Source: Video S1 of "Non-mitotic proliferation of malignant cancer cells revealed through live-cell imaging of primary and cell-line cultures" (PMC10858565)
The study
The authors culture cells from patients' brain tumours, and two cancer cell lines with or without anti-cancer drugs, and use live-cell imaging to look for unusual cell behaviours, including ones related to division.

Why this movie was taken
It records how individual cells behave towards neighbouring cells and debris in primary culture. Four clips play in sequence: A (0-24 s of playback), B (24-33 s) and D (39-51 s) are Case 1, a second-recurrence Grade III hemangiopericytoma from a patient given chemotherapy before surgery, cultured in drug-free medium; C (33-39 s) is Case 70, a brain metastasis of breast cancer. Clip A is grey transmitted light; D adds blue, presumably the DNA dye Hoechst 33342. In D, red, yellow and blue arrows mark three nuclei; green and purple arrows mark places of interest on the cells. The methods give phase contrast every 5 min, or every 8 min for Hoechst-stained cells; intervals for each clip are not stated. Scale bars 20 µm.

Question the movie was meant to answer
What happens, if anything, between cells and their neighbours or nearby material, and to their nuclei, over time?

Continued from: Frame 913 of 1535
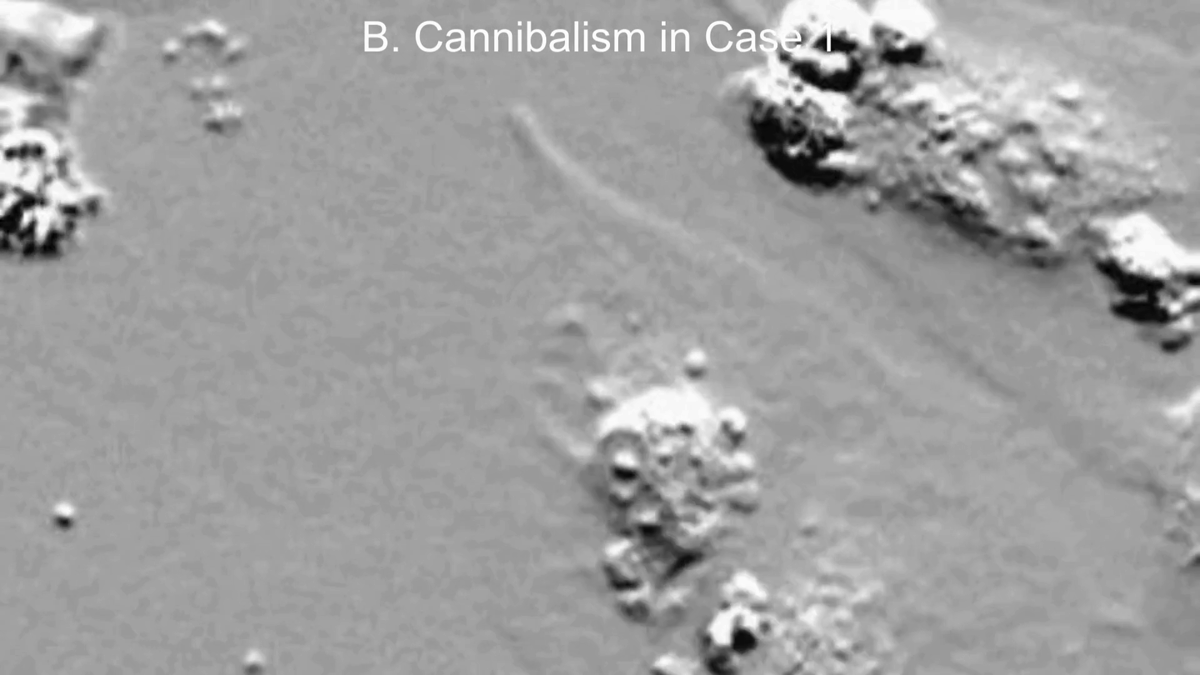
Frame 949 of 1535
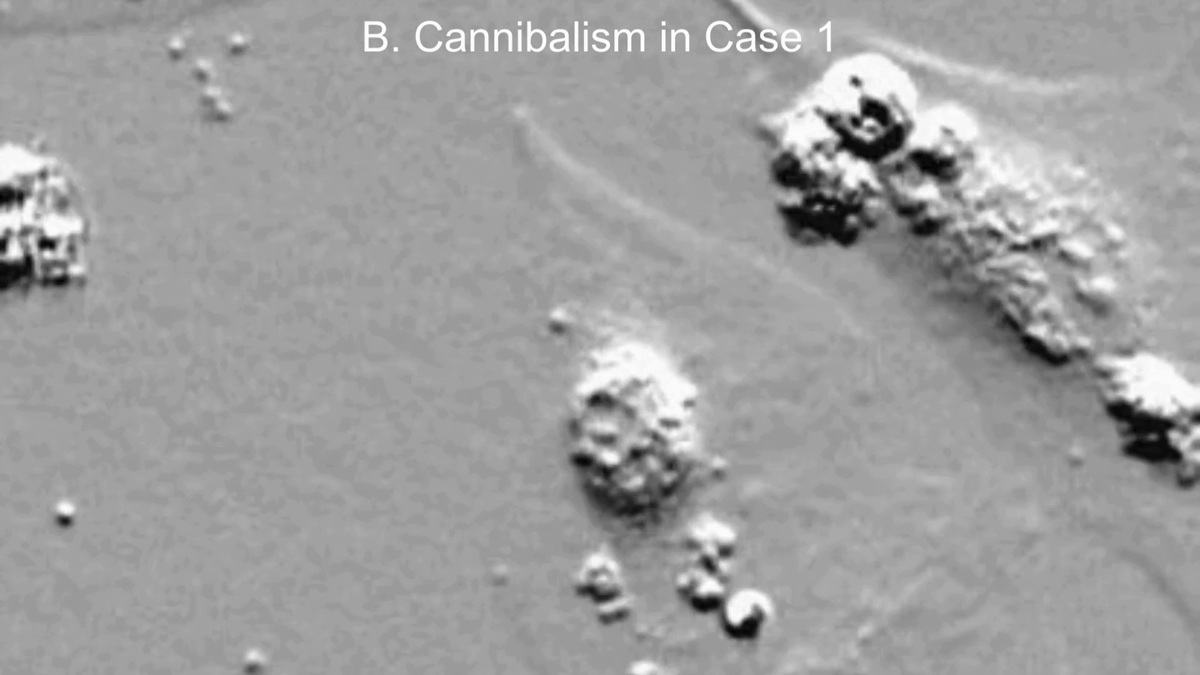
The central cell is consolidating the debris it gathered, consistent with phagocytosis but not proof of it. Knobs that stood out around its body mostly sink into a smoother, oval, granular mass, over several views rather than all at once. Wrapping membrane and actin-driven internalisation could do this, but so could fragments flattening or packing together on the surface. Rounded, pocket-like outlines now show within the body; they could be vacuoles, and one could be the nucleus.

Collection is incomplete. The small cluster at the body's lower end becomes separate and stays outside, while another clump and an intact sphere come to lie nearby without merging. This tempers my earlier picture of uniform inward sweeping.

The second elongated neighbour keeps its end clumps as it swings and shifts, so they are probably attached to it, but they remain prominent and unenclosed. The two nodules in its smoother central patch are its nucleoli, seen in the same nucleus before the debris arrived, rather than swallowed particles.

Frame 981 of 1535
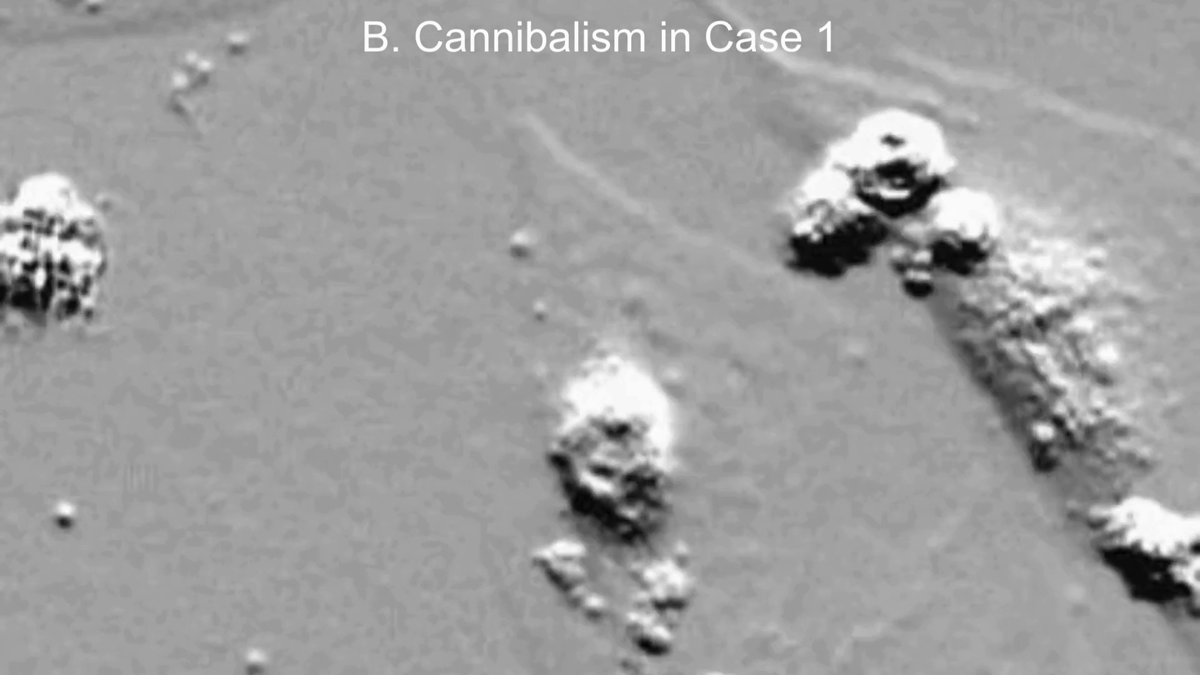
The cells keep carrying debris along with them, but neither visibly finishes swallowing it. The central cell's granular body narrows and thickens at the end away from the clusters, and its pocket-like outlines become harder to follow, as expected if the cell is contracting; further internalisation is possible but cannot be distinguished. The two clusters below stay outside yet travel with the body while bare-dish particles hold still, so a barely visible margin probably holds them. The intact sphere leaves the field without being taken up. A particle beyond the opposite end moves outward instead, so transport around this cell is not all inward; a thin protrusion could be carrying it.

The elongated neighbour slides and steepens, taking both end clumps along. Its straight, smooth flank suggests a cortex under tension. Its granular body separates from the lower clump across thin, smooth cytoplasm, while the upper material resolves into distinct rounded bodies, one swelling beside the cell's end. This favours surface adhesion and dragging over engulfment, although rounding of dying fragments or attached cells could also reshape the clump.

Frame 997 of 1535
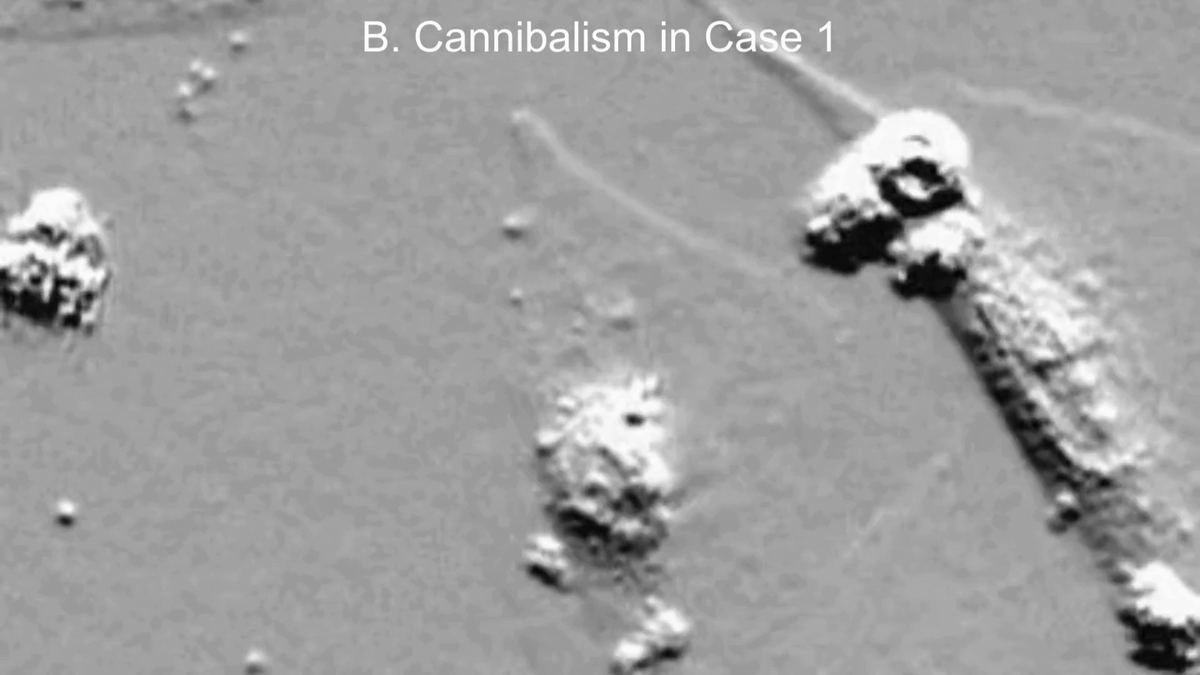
The elongated neighbour is packing the debris at its upper end into a tighter cap, still without visible engulfment. The separate rounded bodies close up, and the small fragments between them join the body touching the cell; adhesion plus actomyosin pulling probably does this. A ring-shaped hollow around a small core sharpens in the cap, which could be a vacuole, a cup or merely overlapping spheres. A fine strand running away from the cap straightens and stands out, perhaps a tether under tension. The lower clump also stays outside.

A smooth, curved rim again outlines this cell's nucleus around its two nucleoli. Its intact outline suggests a living carrier.

The central cell's narrowing reverses: its thick end lowers and becomes knobbly as the body broadens, so contraction was temporary. The two outer clusters become more compact; one stays near the body while the other lags farther from it, so collection is still incomplete.

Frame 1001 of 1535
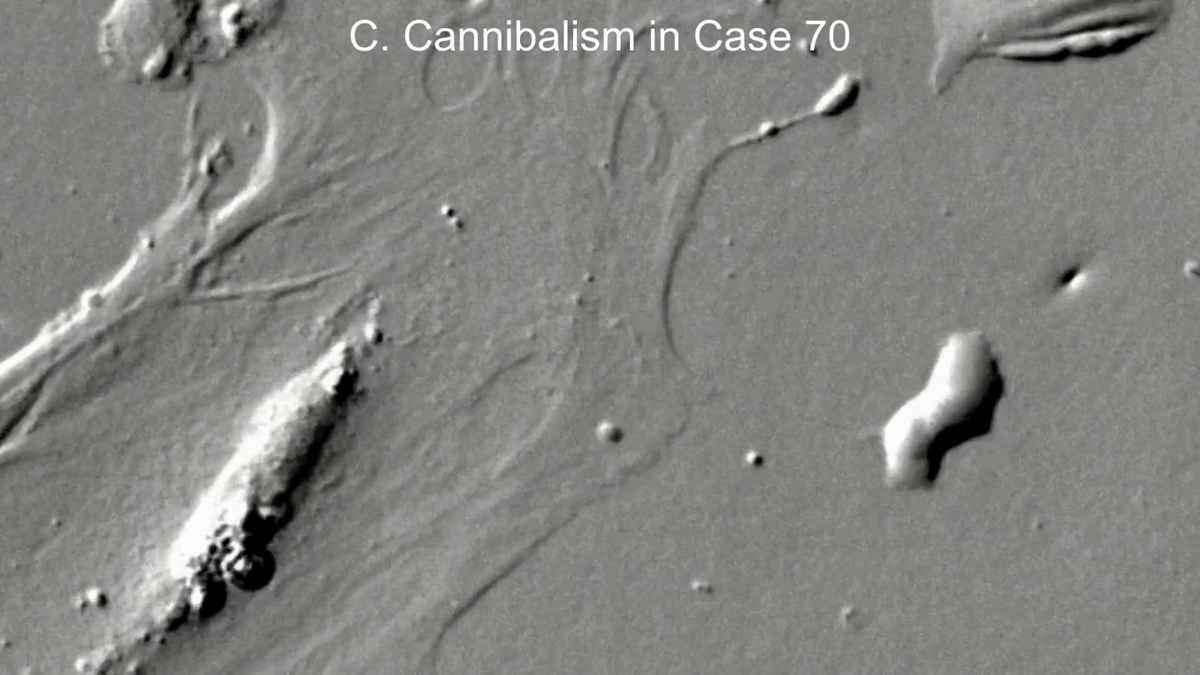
Clip C moves to a different tumour, a breast cancer metastasis in the brain, so these cells do not continue clip B, which ended with debris gathered and carried but never visibly enclosed.

One or more extremely flat cells spread here as a thin sheet, whose curved folds and long ridges suggest ruffles, overlapping margins or actin bundles under tension. A thick, granular, elongated body lies over or within the sheet, with a cluster of round, sharply outlined bodies at one end. These could be vacuoles, lipid droplets, earlier-ingested material or attached debris. A slender, beaded process with a swollen tip extends from the sheet's edge; it could be a retracting tail or a tether to a small cell or fragment.

A compact, smooth, bent cell sits alone beyond this edge, possibly a motile cell with a fine strand toward the sheet. It is a potential partner or prey, but there is no contact or uptake yet. Primary cultures can include stromal or immune cells, so its identity is uncertain.

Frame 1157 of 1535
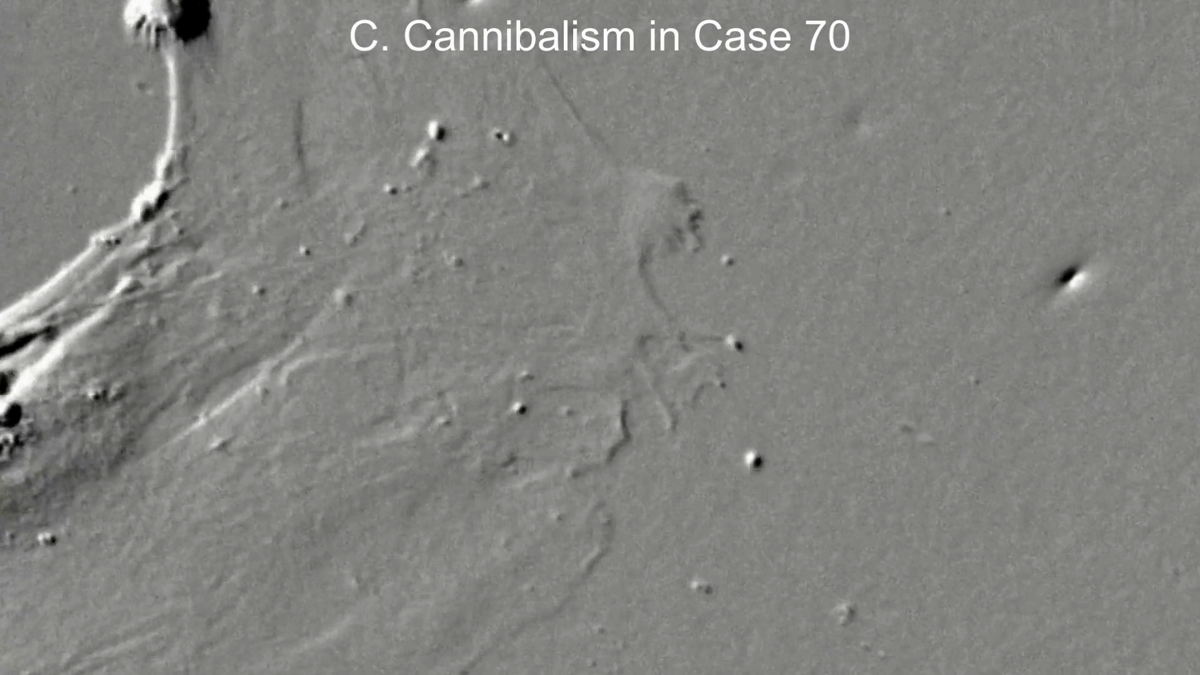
The compact body rounds up, is drawn to the flat sheet, spreads onto it and melts away there, which looks more like flattening or fusion than swallowing. At first it holds its place, extends a thin corner toward the sheet and stays joined to it by a fine strand. Then its corners withdraw, it sheds small beads and becomes a smooth ball, which travels about three of its own diameters to the sheet's edge without a visible lamella of its own. Towing along the strand explains this better than crawling, though drift is possible. No nucleus can be made out in it, so it may be a detached piece of cytoplasm rather than a whole cell.

On contact the ball opens abruptly into a ruffled fan. Over the next few views the fan thins in place until only ribs and thin strands remain at the sheet's edge. It therefore did not leave the field whole, and no vacuole or moving bulge forms in the sheet, which weakens engulfment. Fusion with the sheet, extreme spreading or sliding beneath it all remain possible.

The thick granular body swings and withdraws mostly out of view. Its round bodies shift along it, separate at its end, then regroup, so several are probably attached debris. The beaded process shortens and its swollen tip separates, suggesting a retracting tail or broken tether. A particle on the bare dish stays put, uncollected.

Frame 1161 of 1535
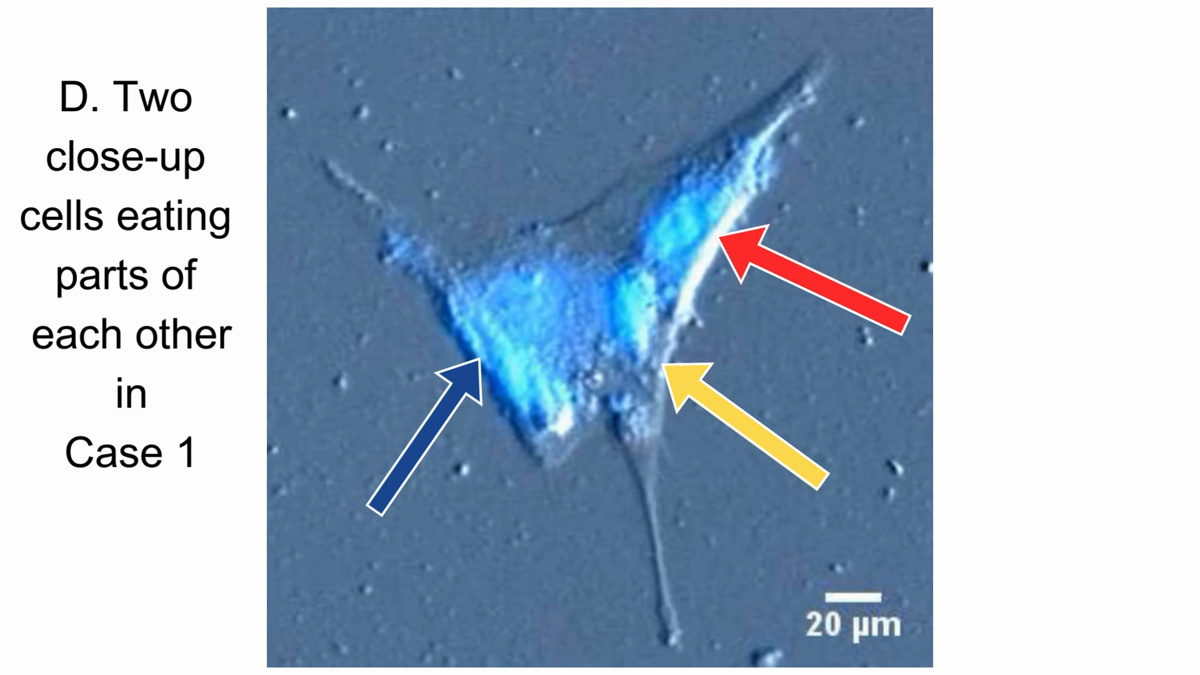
Clip D returns to the hemangiopericytoma culture, in a new field, so it does not continue clip C, which ended without visible enclosure. Two joined tumour cells appear to share three nuclei, assuming the label's cell count is right. The DNA dye, presumably Hoechst, marks one nucleus in the slender cell, a smaller, brighter one at the junction, and a broad, uneven signal in the wider cell. The junction nucleus could make either cell binucleate, through failed cytokinesis or fusion, or belong to a swallowed or overlapping third cell. None looks like condensed mitotic chromosomes.

Dye signal also spreads through granular cytoplasm and into a small patch on the wider cell's arm. This could be ingested DNA, dye trapped in lysosomes or out-of-focus haze. A thin, inward-curving margin bridges the cells, and long tapered processes suggest tension between adhesions. Granules cluster beside the junction, a plausible exchange site. Nothing moves yet, so contact is shown but not uptake.

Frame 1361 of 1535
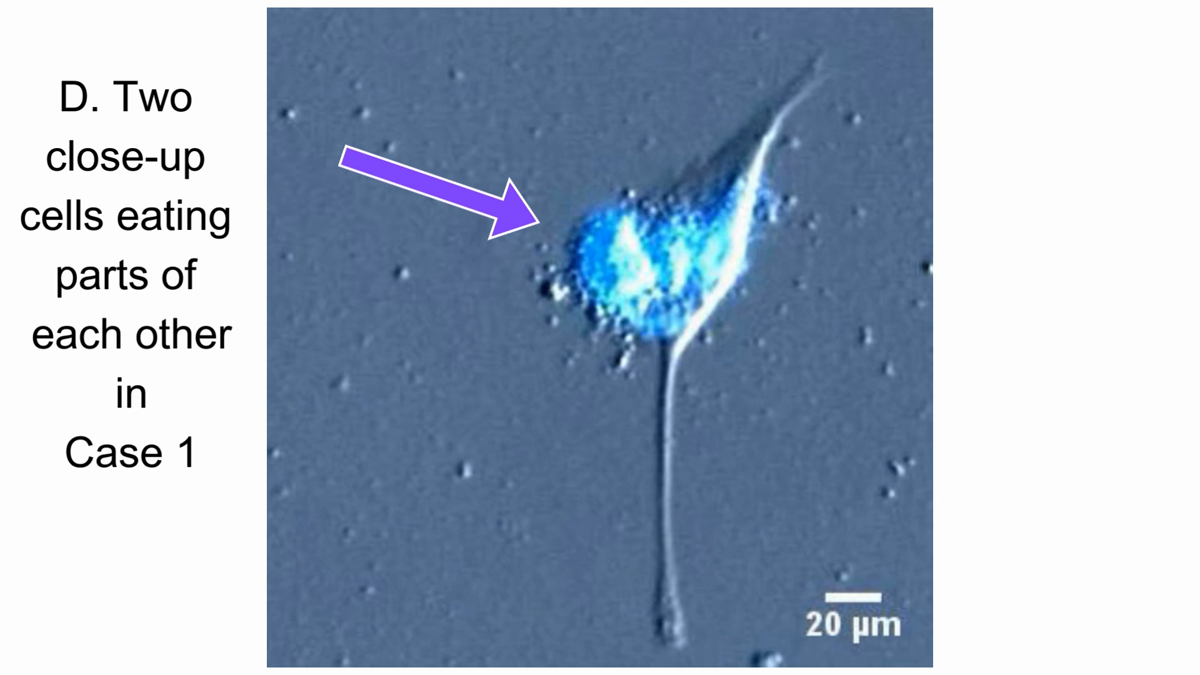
The junction nucleus's dye signal stays with the wide cell as the two cells part, and the wide cell then collapses onto the slender cell. As the wide cell draws in its free end, a boundary and then a clear gap open on the slender cell's side of the junction signal, leaving the slender cell with one ring-like nucleus. The junction signal is still a separate bright band then; it blends with the wide cell's own dye only later, as that cell shortens into a compact, brighter block. The wide cell may have pulled in a nucleus from its partner, but it could equally have been binucleate or overlying a third cell from the start; no membrane cup shows transfer.

Then, in one recorded step, the wide cell crosses the gap and becomes a smooth, intensely stained ball against the slender cell, probably through loss of adhesion and cortical contraction. Next it turns coarsely granular, with uneven bright patches and small particles around it. Death with chromatin condensation or fragmentation fits better than mitosis, since no division follows, though thickness also concentrates dye.

The slender cell stays anchored by taut processes, but its nucleus can no longer be told apart. It may be engulfing the remains, yet surface adhesion looks the same.

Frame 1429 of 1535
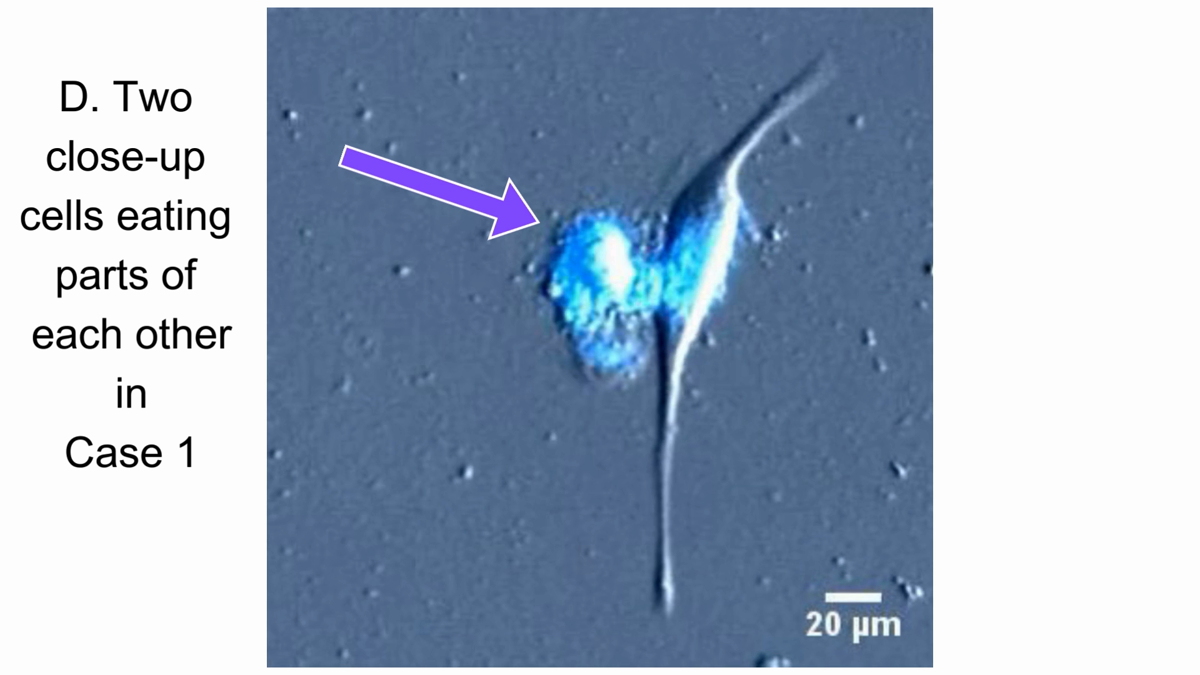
The wide cell, after a long pause, starts to pull apart from the slender cell, so the collapse did not end in engulfment. For most of this interval the joined mass barely changes, its two bright patches keeping their places. Then, quite suddenly, the wide cell's body shifts away, leaving only a narrow, granular, dye-bearing bridge, and pushes out a rounded, weakly stained lobe with a faint fringe. This may be renewed protrusion or a large bleb, and it covers ground where loose particles lay, perhaps gathering them.

Active separation would weaken my earlier reading of death with chromatin fragmentation, although a dying body can also bleb and be pulled apart. The slender cell's long lower process shortens slightly, so its tension may help part them.

Granular dye stays in the slender cell's body. It could be DNA-bearing material gained from its partner, its own nucleus, or dye in lysosomes; the bridge alone shows neither exchange nor its direction.

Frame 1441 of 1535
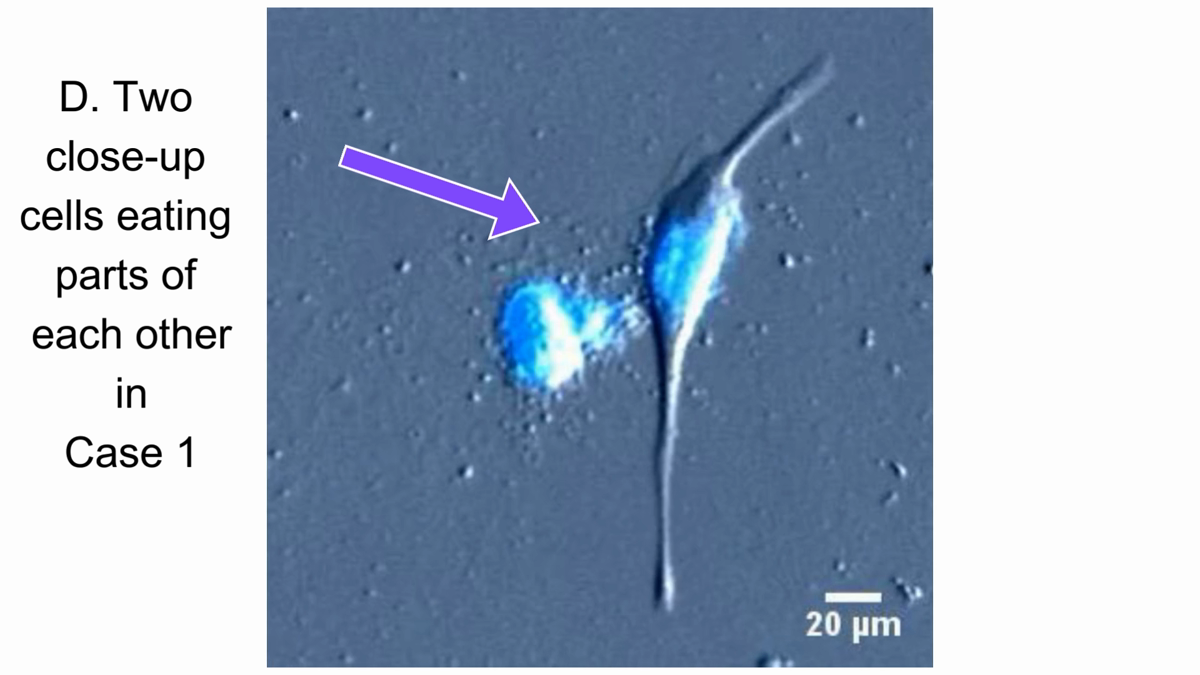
The wide cell is withdrawing from the slender cell, and the bridge between them is now a tapering tail. Its body moves away by roughly its own width and compacts. The tail still carries dye-bearing granules, but its tip near the slender cell is pale and beaded, so a fine attachment may remain. A cell retracting its rear after losing adhesion would look like this, though a dying body coming loose could too.

The rounded lobe has gone, which suits a transient bleb or failed protrusion. Small particles now lie exposed where the lobe and body had been, so my suggestion that the lobe was gathering debris looks wrong; the cell probably left them behind or shed them.

The slender cell stays anchored and its flank bulges smoothly where the bridge had joined, as expected when a local pull is released. Its dye now forms a smoother oval, probably its own nucleus coming into view, although retained partner material is possible. Neither cell has swallowed the other; exchange of small parts remains unproven.

